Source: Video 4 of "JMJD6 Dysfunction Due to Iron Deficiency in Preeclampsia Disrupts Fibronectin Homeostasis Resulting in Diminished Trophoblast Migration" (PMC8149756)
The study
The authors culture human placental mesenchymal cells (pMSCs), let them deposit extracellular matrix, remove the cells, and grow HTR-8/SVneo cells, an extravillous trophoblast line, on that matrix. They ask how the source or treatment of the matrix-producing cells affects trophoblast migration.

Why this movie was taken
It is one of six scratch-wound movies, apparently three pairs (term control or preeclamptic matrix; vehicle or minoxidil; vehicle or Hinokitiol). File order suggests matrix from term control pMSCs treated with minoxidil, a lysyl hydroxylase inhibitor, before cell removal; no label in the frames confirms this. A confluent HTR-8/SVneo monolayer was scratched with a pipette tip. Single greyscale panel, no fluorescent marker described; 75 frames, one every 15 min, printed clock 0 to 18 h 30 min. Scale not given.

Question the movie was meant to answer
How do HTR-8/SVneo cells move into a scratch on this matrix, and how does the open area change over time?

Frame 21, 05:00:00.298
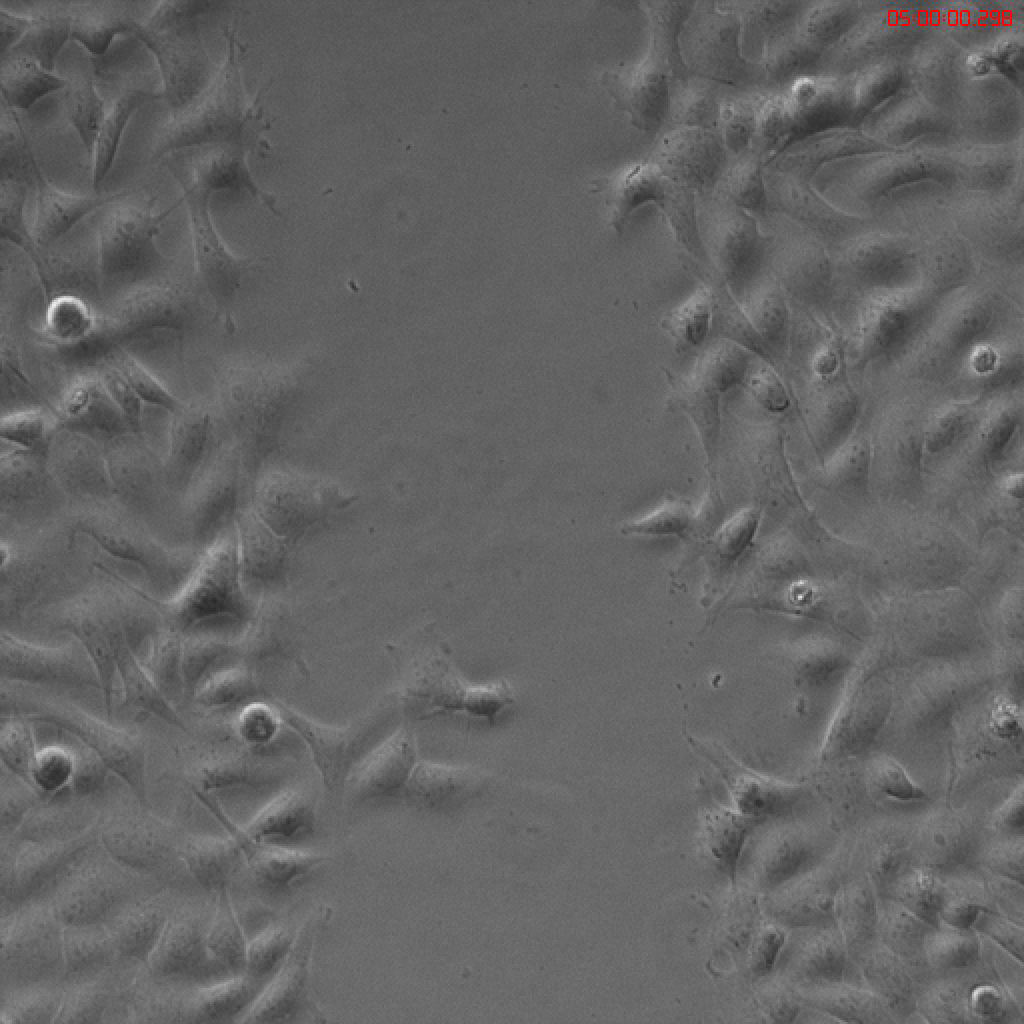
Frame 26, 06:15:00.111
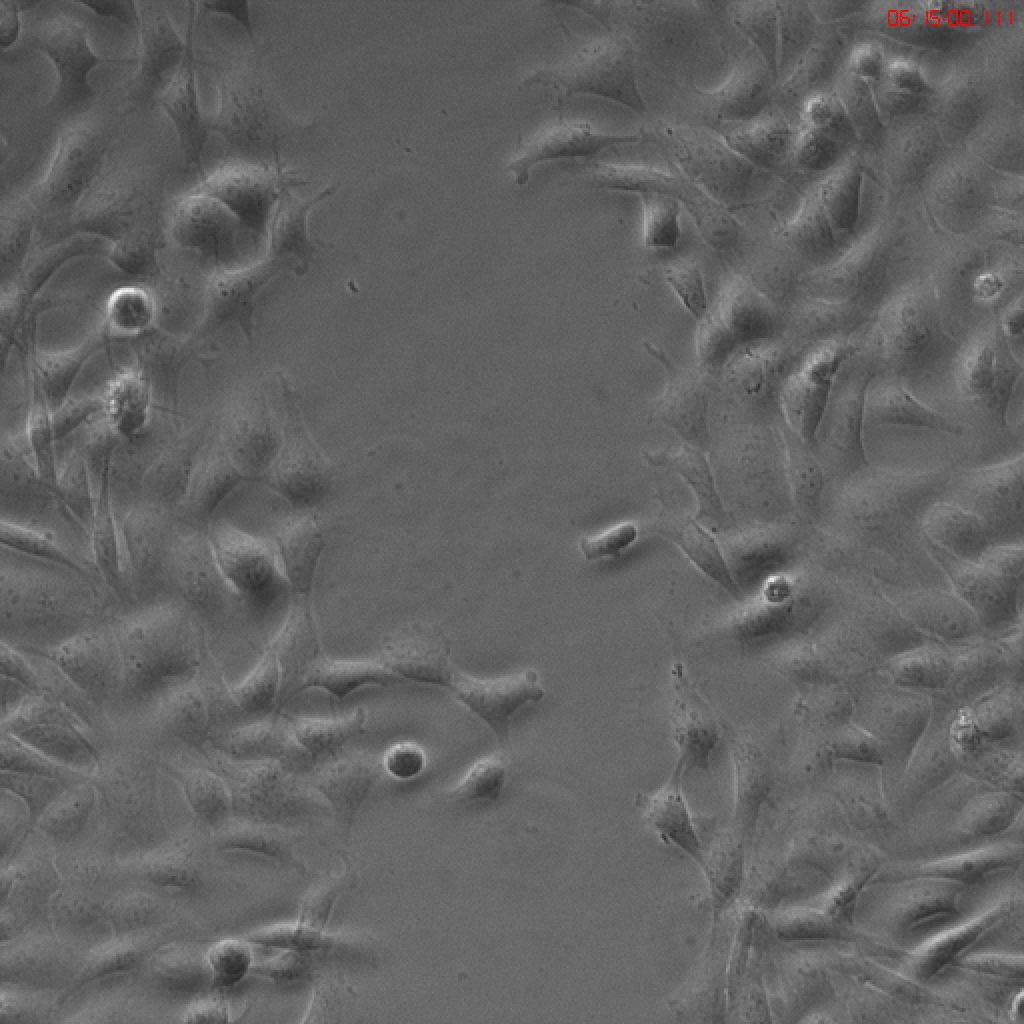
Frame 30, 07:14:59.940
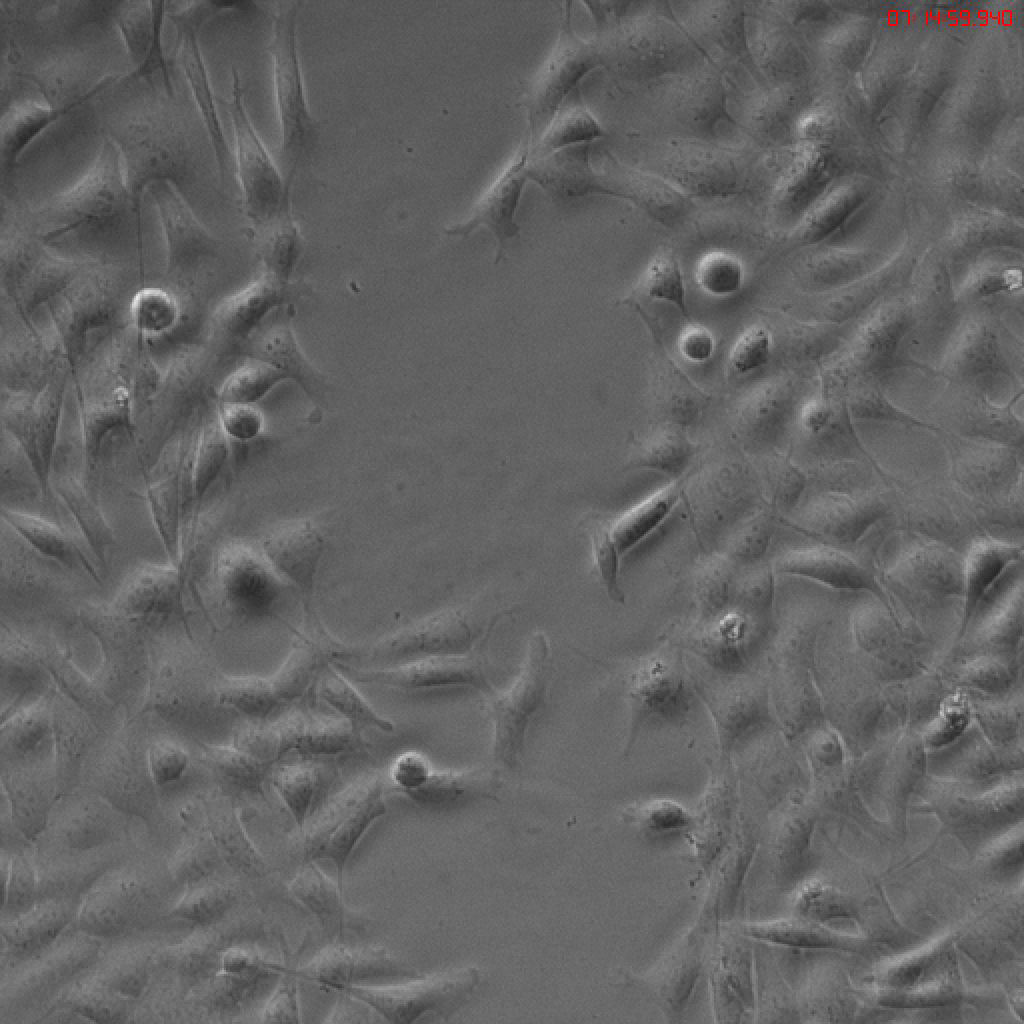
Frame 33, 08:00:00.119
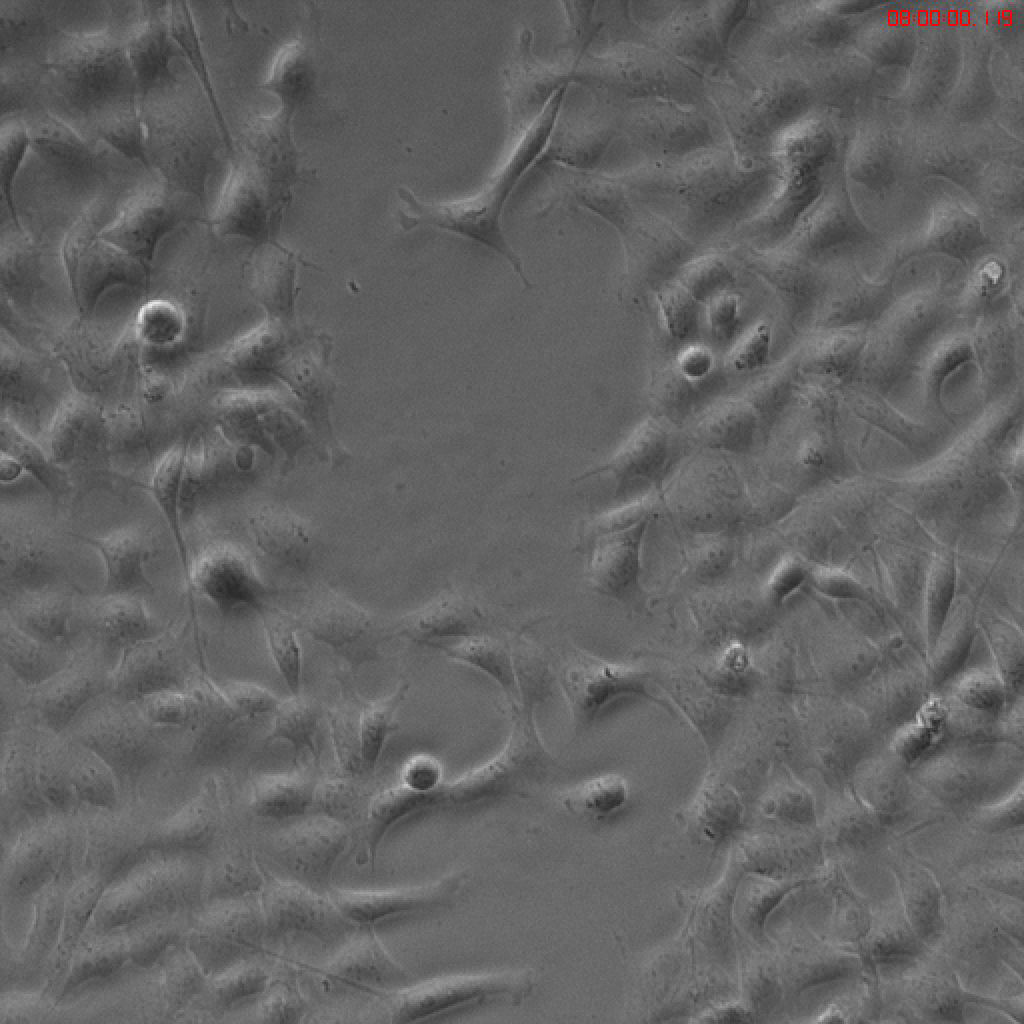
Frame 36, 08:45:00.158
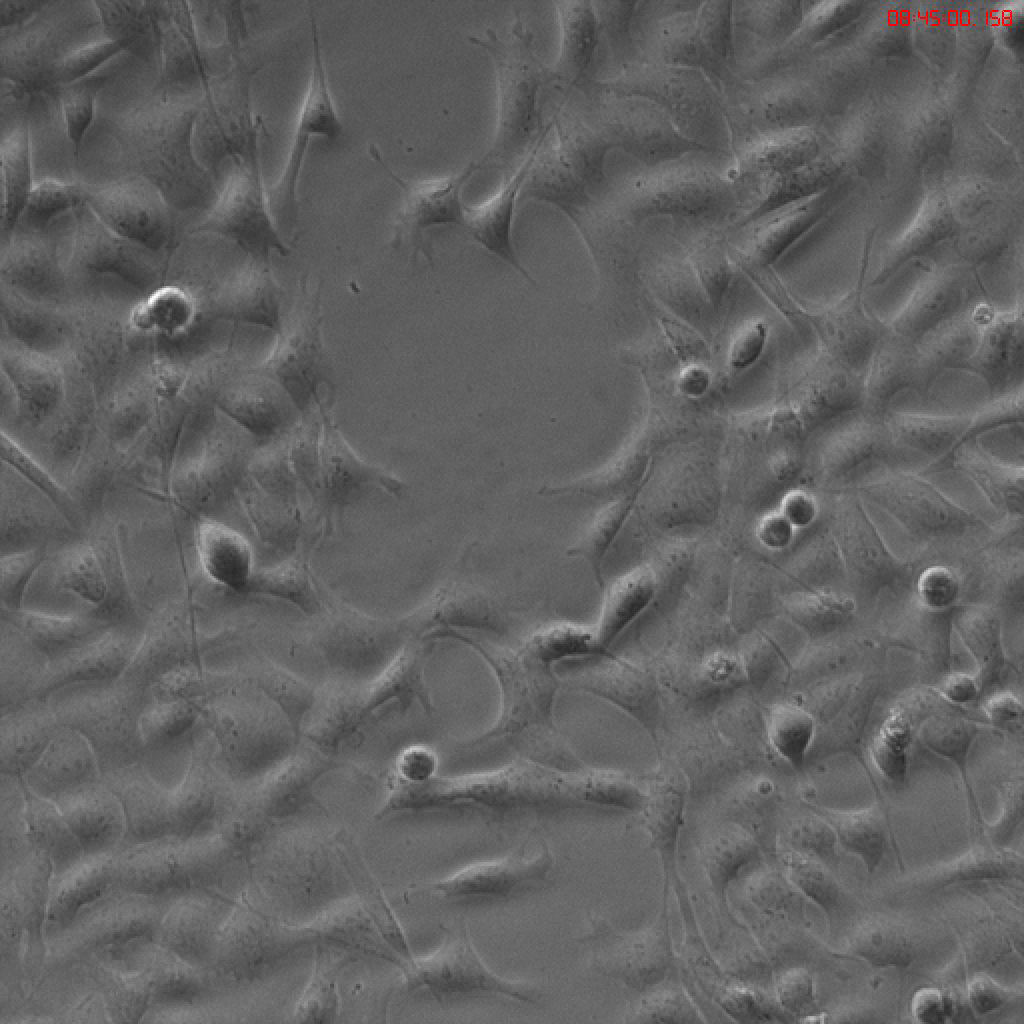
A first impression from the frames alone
Several cells stay round for hours, bleb violently, then flatten as an undivided dome: possible mitotic slippage in trophoblasts. Seen: the upper cell is round from about frame 15-17 to frame 43, far longer than the 30-60 min of ordinary rounding, splitting and respreading in this field. It becomes a blebbed cluster (frames 45-47), then a smooth dark dome (49), then what looks like a broad flat cell with a small ring-like inclusion (51-53). The teardrop cell is already a dark dome from about frame 26, is fully round from about 39 to 55, and is a dark dome again at 59 before flattening. A third cell is round at 51-55, forms blebbed lobes at 58-59 and flattens by 60-62. The shared order of long rounding, blebbing, dome and flat cell is more specific than separate cases of delayed mitosis or death. Established: cells held long in mitosis can exit without dividing and become tetraploid, extravillous trophoblasts can become polyploid, and HTR-8/SVneo carries SV40 large T, which weakens p53 control. Inference: these cells may be slipping out of mitosis into a large, probably polyploid state. Alternatives are late cytokinesis hidden by blebs, transient loss of adhesion, or death with a neighbour spreading over the remains.

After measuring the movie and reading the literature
A few trophoblasts round for hours, then respread
In this movie 3 of 9 long-lasting round-cell tracks end in bubbling, one dark dome and a flattening cell instead of an obvious pair of daughters, and in one cell the body that flattens is as large as an undivided cell; nobody has tested whether the chromosomes failed to separate.

No DNA or membrane marker was used, so the tests that would prove mitotic slippage cannot be run on this movie. What can be judged is the shape and size of cells.

Dividing cells here ball up briefly and split: 178 of 197 automated round-cell tracks last four frames or fewer, and 7 of 8 randomly drawn short tracks visibly split. Nine tracks last eight frames or more. Three of these nine show rounding, blebbing, a dome and flattening; one ends as debris, one is ambiguous and four are uninformative.

The lower cell is the best case. It is round for about 4.25 hours, blebs at frames 56-57, is one round body shedding blebs at 58, one dome at 59 and then one flat cell. That frame-58 body is 32 pixels wide, against 17-27 for eleven ordinary daughters and a median of 32 for thirteen ordinary mothers. The cell itself often read 36-41 pixels earlier, so some volume may have been lost. The upper cell is round for at least 7.5 hours and makes one dome at 49, but from 52 its flat area looks two-part. A further cell, round for about 2.5 hours, follows the order but is not followed to its end. The reader's third cell becomes two bodies after about 1.5 hours and is dropped.

Other movies give one similar cell in Video 3 and one probable in Video 5. They also give counterexamples: a long-rounded Video 3 cell divides cleanly, and a long-rounded Video 5 pair turns to debris. Long rounding therefore has several outcomes. Videos 1, 2 and 6 could not be tested fairly, and no matrix effect can be claimed.

I conclude that a few cells probably leave a mitosis-like state without stable division. Slippage, failed cytokinesis, blebbed late division and reattachment are not separated. The cause, including light, is untested.

Figure 7 and Supplementary Figures 4 and 5 show only stills and closure measurements, and the passages read do not discuss rounded cells. The nearest opened paper films slippage after a microtubule drug with labelled histone. Primary extravillous trophoblasts become tetraploid by a route without signs of mitosis, so that parallel does not help. What remains new is a suggestive example in undrugged HTR-8/SVneo cells, of modest interest until histone imaging is done.

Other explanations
1. Delayed mitosis with blebbed cytokinesis and overlapping daughters (about 25% lower, 35% upper; most likely for the third). For: two-part flat area at 52-54, two bodies of the third cell, clean late division in Video 3, 15 min steps. Against for the lower cell: one 32 px body at 58 compared with 17-27 px for 11 ordinary daughters, and one dome at 59.
2. Non-mitotic loss of grip, then reattachment (about 15%). For: some cells were round at the first frame and one then spread; the lower cell was domed about 3 h before rounding. Against: the extra cell rounded within about 30 min like ordinary dividing cells.
3. Death, with a neighbour covering or engulfing the remains (about 5-10%). For: deaths after long rounding occur in the main movie, Video 3 and Video 5, and inclusions stay beside the flat cells. Against: large smooth domes at 49 and 59, unlike the persistent bright debris of the deaths.
4. Light or culture stress as cause of the delay: possible, untested; light dose not given. The published case used intense 488 nm light.
5. Minoxidil-matrix effect: untested; single similar cells occur in Videos 3 and 5, and rates cannot be compared.

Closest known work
Nearest opened: PMC2834648. Same: cells held in mitosis and leaving without division, filmed with H2B-GFP (16 of 23 arrested cells slipped). Differs: a microtubule drug, other cell types, chromatin seen. Left as new: only a suggestive, unmarked example in undrugged HTR-8/SVneo cells.
PMC6200260 (opened): extravillous trophoblasts become tetraploid by endoreduplication with no signs of mitosis in HLA-G+ cells. Same: trophoblast tetraploidy. Differs: route lacks mitosis, so it does not support the reader's parallel.
PMC10620154 (opened): strong 488 nm light prolongs mitosis. Differs: fluorescence light, delay as outcome.
Search openings only, not opened: PMC8446284 and PMC10361533 (polyploid or hyperdiploid trophoblasts), PMC6274067 (review of slippage), PMC13672370 (slippage compared with other routes to genome doubling). Searches in checks gave no filmed slippage in this line.

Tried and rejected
The reader's three-cell group: rejected, the third cell becomes two bodies. Long rounding as a sign of slippage: rejected, one Video 3 cell divided cleanly and others died. First detector, one halo direction: failed in other movies, replaced by four directions, still weak in Videos 1, 2, 6. An earlier run gave no output. Diameter fit: useful at frame 58 but noisy, and it failed on the teardrop and blebbed cell (22 px at 55, 16 px at 57). Flat area and nuclear counts: not readable. Rates between matrices: not compared. Cell (402,760), round 26-36 then lobed: left ambiguous.

